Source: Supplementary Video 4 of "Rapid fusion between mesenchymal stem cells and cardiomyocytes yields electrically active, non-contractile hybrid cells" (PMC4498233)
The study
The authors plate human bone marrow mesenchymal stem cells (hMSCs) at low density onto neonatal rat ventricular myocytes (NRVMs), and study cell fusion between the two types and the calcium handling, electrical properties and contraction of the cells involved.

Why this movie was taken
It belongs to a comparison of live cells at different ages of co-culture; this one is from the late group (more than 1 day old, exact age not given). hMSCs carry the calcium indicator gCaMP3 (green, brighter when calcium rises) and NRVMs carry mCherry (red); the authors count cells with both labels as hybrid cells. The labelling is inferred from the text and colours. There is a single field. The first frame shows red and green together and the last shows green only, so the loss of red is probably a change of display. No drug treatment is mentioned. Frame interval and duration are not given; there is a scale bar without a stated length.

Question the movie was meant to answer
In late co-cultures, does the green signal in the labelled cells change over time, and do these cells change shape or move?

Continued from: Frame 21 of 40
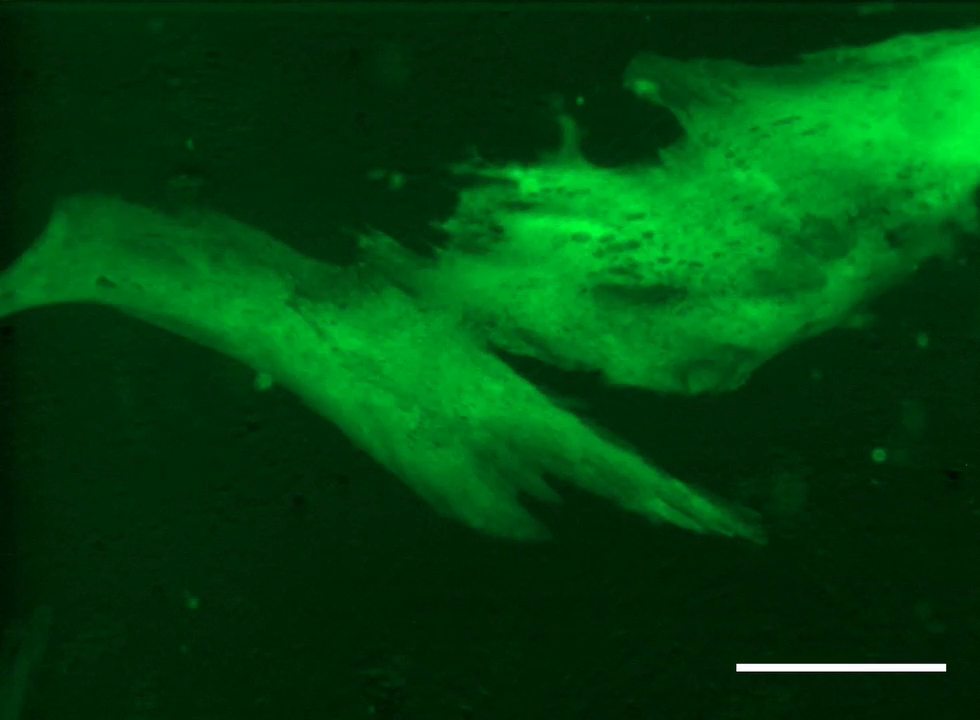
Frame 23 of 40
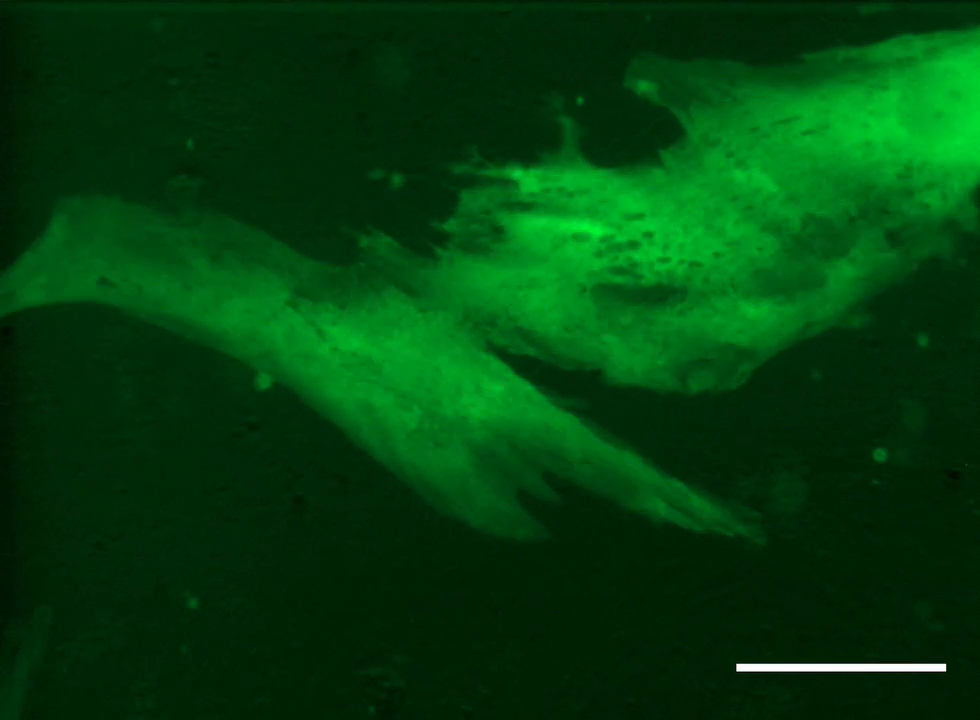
Both gCaMP3 cells are still clearing calcium from the third transient, and neither has begun another rise. The indicator dims across both cell bodies, more in the first step than in the second, while the cell-free background holds. The cells are now three frames past their high point, the same phase at which the previous decline was still near its low just before the abrupt rise. A rise in the next frame would therefore keep the four-frame spacing. The slowing fall again fits pumps and exchangers removing less calcium as it nears rest, stretched by gCaMP3's slow unbinding.

The neighbouring myocytes are quiet in this phase: the specks over them and the upper cell's thin side process settle at their resting positions. Their rest coincides with low calcium in the gCaMP3 cells, as expected between beats of a shared rhythm. The upper cell's organelle-like gaps keep their spacing and the margins of both cells stay put, so no late twitch appears in the window where a lagging contraction might show. That further supports weak or absent contractile coupling.

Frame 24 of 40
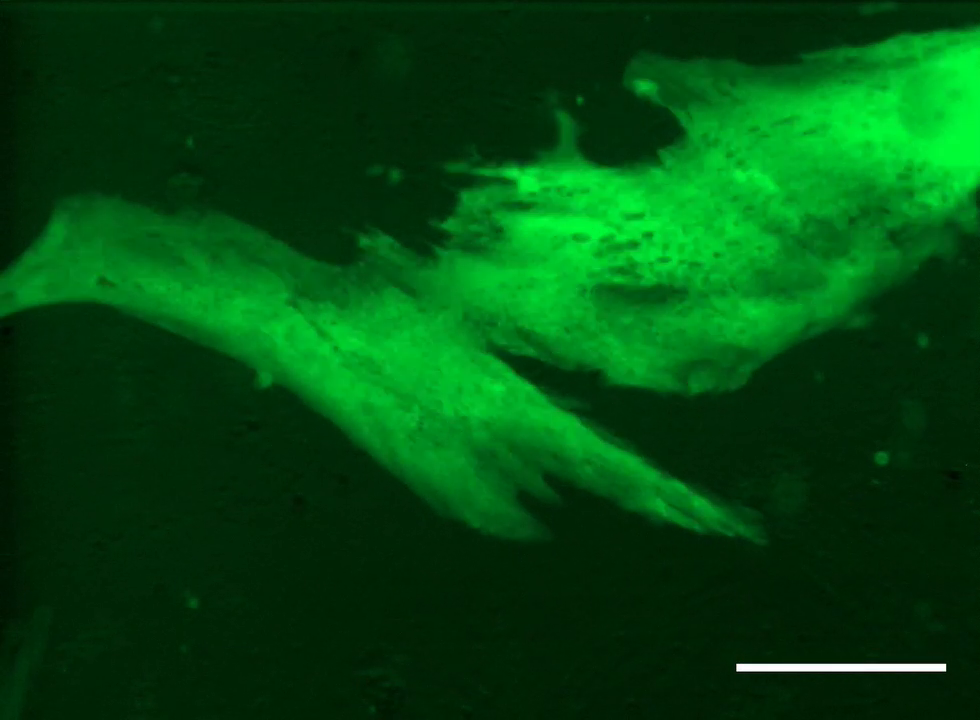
Both gCaMP3 cells fire a fourth calcium transient together, in the frame predicted from the earlier spacing. The indicator climbs across both cell bodies in a single step while the cell-free background stays dark. Bright points now recur at about frames 12, 16, 20 and 24, which weakens my earlier worry about irregular cycles. The specks over the neighbouring myocytes jump outward again by the same amount and in the same directions as at the last peak, and the upper cell's thin side process is drawn outward with them. Neighbouring myocytes therefore beat in step with these calcium rises, which strongly favours a shared drive, most simply pacing through gap junctions. Excitability gained by fusion could contribute, and the frames do not show which cell fires first.

In the upper cell, the nucleus returns as a dimmer disc within brightened cytoplasm, again because its signal rises less; a single-step rise cannot show a delay.

The organelle-like gaps keep their spacing and the broad margins hold, so calcium rises without clear shortening of the gCaMP3 cells, while their neighbours visibly contract.

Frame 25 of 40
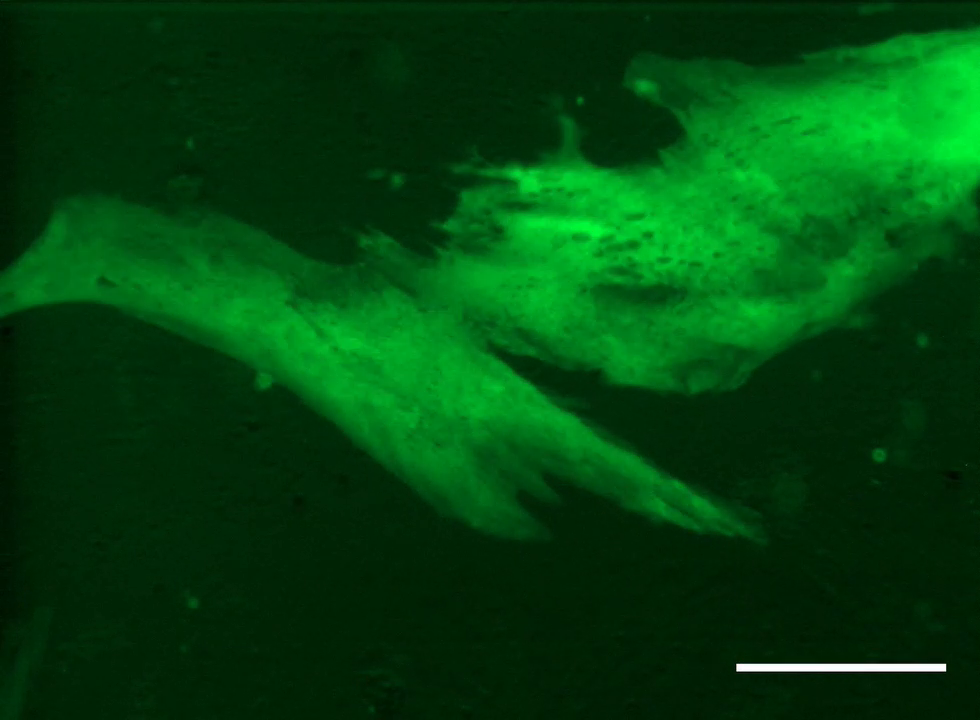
Both gCaMP3 cells begin clearing calcium from the fourth transient, one frame after its high point, as they did after the third. The two cell bodies again dim by the same share, losing nearly two-thirds of their rise, while the lower cell's arm and tips lose only about half. This repeated lag belongs to the thin parts of the lower cell, not to the whole cell. It could reflect later arrival of calcium there, slower removal, or stronger buffering. Around the upper cell's nucleus the cytoplasm loses a slightly larger share than the nuclear area, so the nuclear disc loses contrast.

The organelle-like gaps and broad margins still hold at this second post-peak step, again favouring weak or absent contractile coupling. The specks over the neighbouring myocytes and the upper cell's thin side process spring back almost to rest, as they did just after the third peak. The myocytes' mCherry is no longer displayed, but their beat can thus still be followed through these specks, and it relaxes as calcium falls in the gCaMP3 cells.

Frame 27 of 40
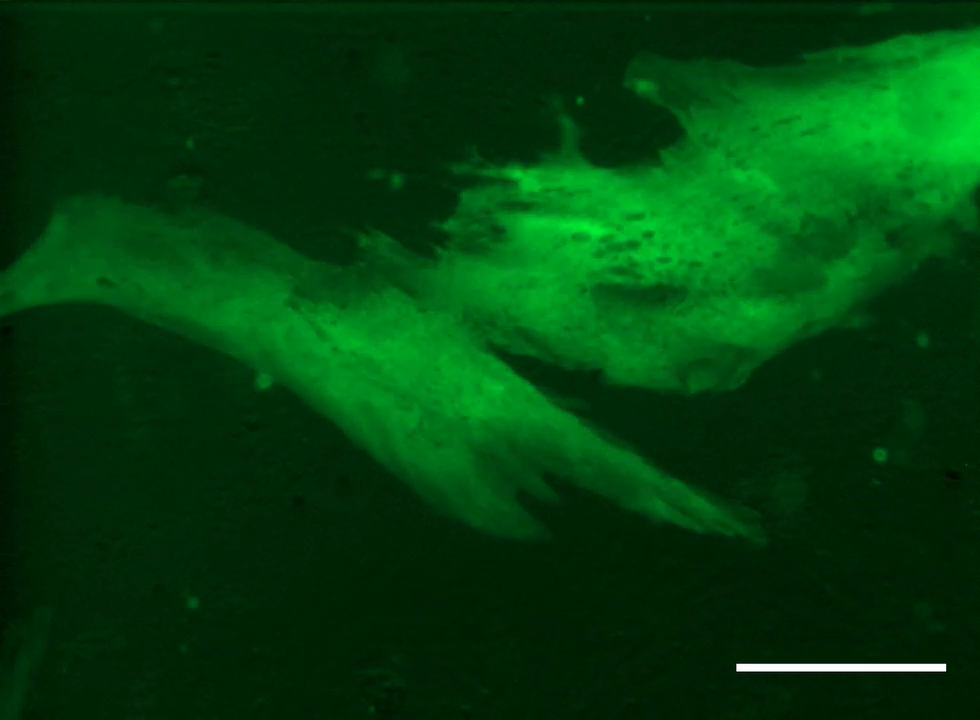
Both gCaMP3 cells carry on clearing calcium from the fourth transient, and neither has begun a fifth rise. The indicator dims across both cell bodies, mostly in the first step and little in the second, while the cell-free background holds. This is the same flattening tail seen before the fourth rise, so an upstroke in the next frame would keep the four-frame rhythm.

The bodies of both cells are already close to baseline after the first step, whereas the lower cell's long arm and tips go on falling through the second. Calcium therefore settles last in those thin parts. Less pump or exchanger activity there, or a later rise, could both produce this, as could stronger buffering.

The upper cell's organelle-like gaps keep their spacing and the margins of both cells hold, so this phase shows neither shortening nor relaxation. The neighbouring myocytes are also at rest: the specks over them and the thin side process stay near their resting positions, as expected between beats.

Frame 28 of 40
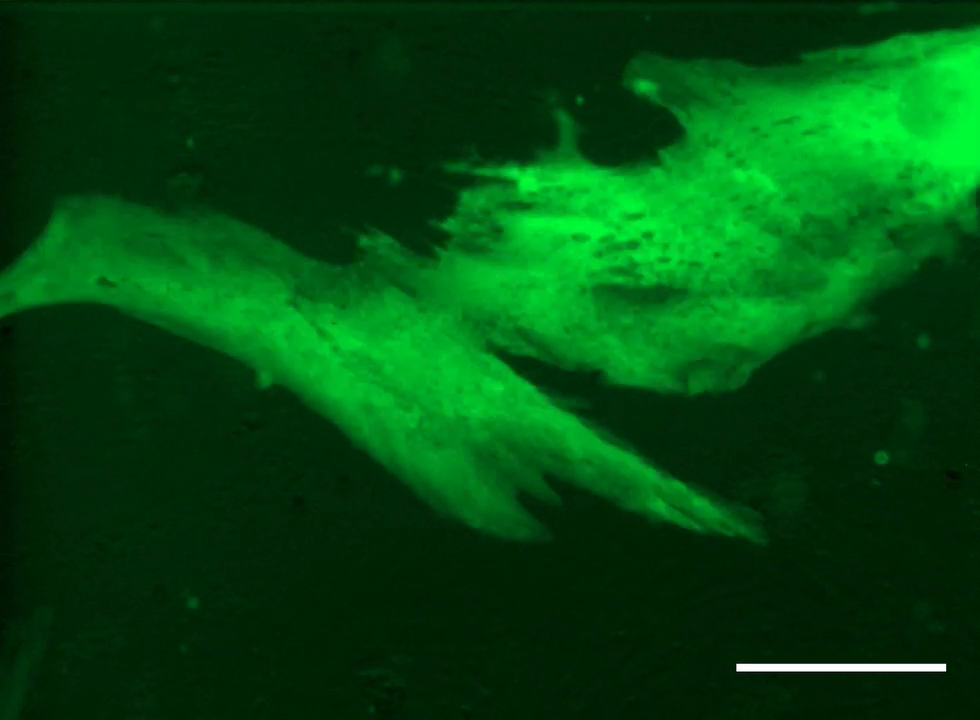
Both gCaMP3 cells fire a fifth calcium transient together, again in the predicted frame. The indicator climbs in one step across both cell bodies while the cell-free background stays dark, extending the rhythm of bright points to frames 12, 16, 20, 24 and 28. Relative to its resting level, the rise is about one-third in both cell bodies and about two-thirds or more in the lower cell's arm and tips, so the lower cell does not have a small transient. The larger relative change in thin parts may reflect a greater share of freely responding cytoplasm there.

The upper cell's nucleus returns as a dimmer disc, as at earlier rises.

The specks over the neighbouring myocytes jump outward once more, one of them by about 2.5% of the scale bar's length, and the thin side process is pulled with them. Neighbouring contraction and calcium in the gCaMP3 cells therefore share one rhythm, which makes pacing by beating myocytes through gap junctions more likely than independent oscillations. The upper cell's organelle-like gaps keep their spacing in the same frame. Since the sampling catches the neighbours' twitches, an equally strong twitch in the gCaMP3 cells is unlikely to have been missed.

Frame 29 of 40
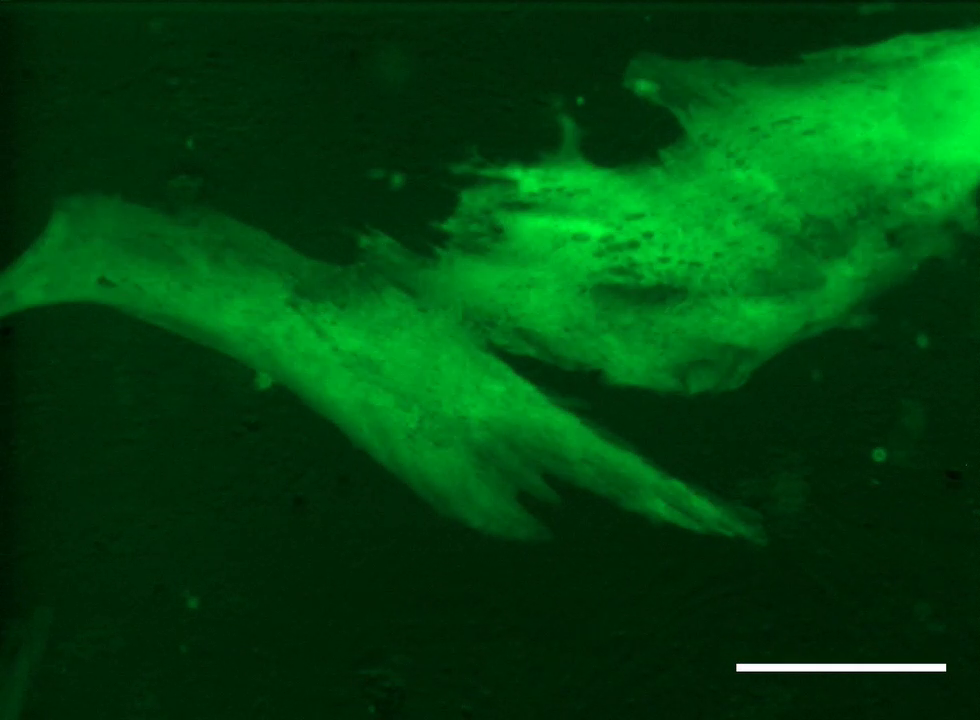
Both gCaMP3 cells start clearing calcium from the fifth transient one frame after its high point, the same phase as in the last two cycles. The two cell bodies lose nearly two-thirds of their rise together, and the lower cell's arm and tips again lag, keeping about half. Around the upper cell's nucleus the cytoplasm again loses a slightly larger share than the nuclear area, so the disc fades into it.

The neighbouring myocytes relax in the same step, as the specks over them spring back close to rest. The upper cell's thin side process returns toward the cell body with them. That movement is therefore best read as recoil once the neighbours stop pulling, and not as a pull by the upper cell on its own process. The upper cell's organelle-like gaps and broad lower margin hold their positions, so a coordinated shortening of the cell still is not visible.

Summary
Beating myocytes couple electrical excitation to calcium entry, store release and shortening. Pumps and exchangers then clear the calcium. Cells derived from hMSCs could join this rhythm through gap junctions or gain excitability through fusion. Frames 1–10 hold one two-label picture, in which both gCaMP3 cells contain mCherry puncta over a weaker diffuse signal. From frame 11 only gCaMP3 is displayed. Both cells then show eight calcium transients together, with high points at frames 12, 16, 20, 24, 28, 32, 35 and 39, about 3.9 frames apart on average. Upstrokes take one or two frames and decay about two or three. Specks lying over neighbouring myocytes jump outward at each high point and spring back in the next frames, so those myocytes beat in step with the gCaMP3 cells. This makes pacing by myocytes the likeliest explanation, because isolated mesenchymal stem cells spike only about eight times in 30 minutes (PMC5397732). No myocyte calcium was recorded, and the frames do not show which cell leads. Neither gCaMP3 cell clearly shortened or migrated. Without a frame interval the rate is unknown, and sparse sampling could even disguise the true period.

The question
The movie answers this largely. The calcium part is clear: gCaMP3 rises and falls repeatedly in both cells while the cell-free background stays dark, by about one-third in the cell bodies and two-thirds or more in the lower cell's arm and tips (frame 19 against frame 20). On shape and movement, the bodies hold still: they strain by no more than about 0.3% between low and high calcium, and neither drifts from frame 14 to frame 38. Only the upper cell's thin side process moves with each beat, drawn outward at the peaks (frames 20, 24, 28, 35, 39) and recoiling afterwards, so it is probably tugged by neighbours. A very weak or brief twitch could be missed. The movie does not establish that these cells are true hybrids, what drives their calcium, or how late cultures differ from early ones.

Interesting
Neighbouring movement and gCaMP3 share one rhythm: one speck travels about 2.5% of the scale bar's length at strong peaks, while specks over the cell-free gap stay still. The synchrony is fairly certain, its cause is not. Gap junctions could carry excitation, but stretch might also admit calcium, since prolonged stretch can start oscillations in hMSCs (PMC4203723). Gap-junction blockers, and stopping contraction while leaving excitation intact, would separate these.

The lower cell's arm and tips lag its body: they keep about half of their rise one frame after a peak (frames 21, 25, 29), against a little over a third in both cell bodies, and they are also less advanced during the partial rise at frame 15. Confidence is moderate. Later spread, slower removal or stronger buffering could cause it. Fast line scans along the arm, then blocking SERCA or the sodium-calcium exchanger, would test it.

The upper cell's nucleus stands out as a dimmer disc at high points (frames 20, 24) and blends in at lows (frame 19), because its signal rises less than that of the cytoplasm. Its decline is slightly slower, as known for nuclear calcium in paced myocytes (PMC4405540), but a delayed rise is not resolved. Indicator partly excluded from the nucleus, overlying cytoplasm and near-saturation could contribute. A nucleus-targeted indicator would test it.

mCherry in the gCaMP3 cells is punctate with a weaker diffuse component (frame 1), and the adjacent heavily labelled myocyte lacks clear gCaMP3. Vesicle uptake, lysosomal retention, light leaking between channels or an overlapping myocyte could mimic fusion. In another movie of the same paper (Supplementary Video 3), gCaMP3 cells with similar puncta made one slow transient over about 30 frames and no rapid rhythm, so puncta alone do not predict myocyte-like cycling. Lysosomal dyes, confocal sectioning and species-specific nuclear staining would help.

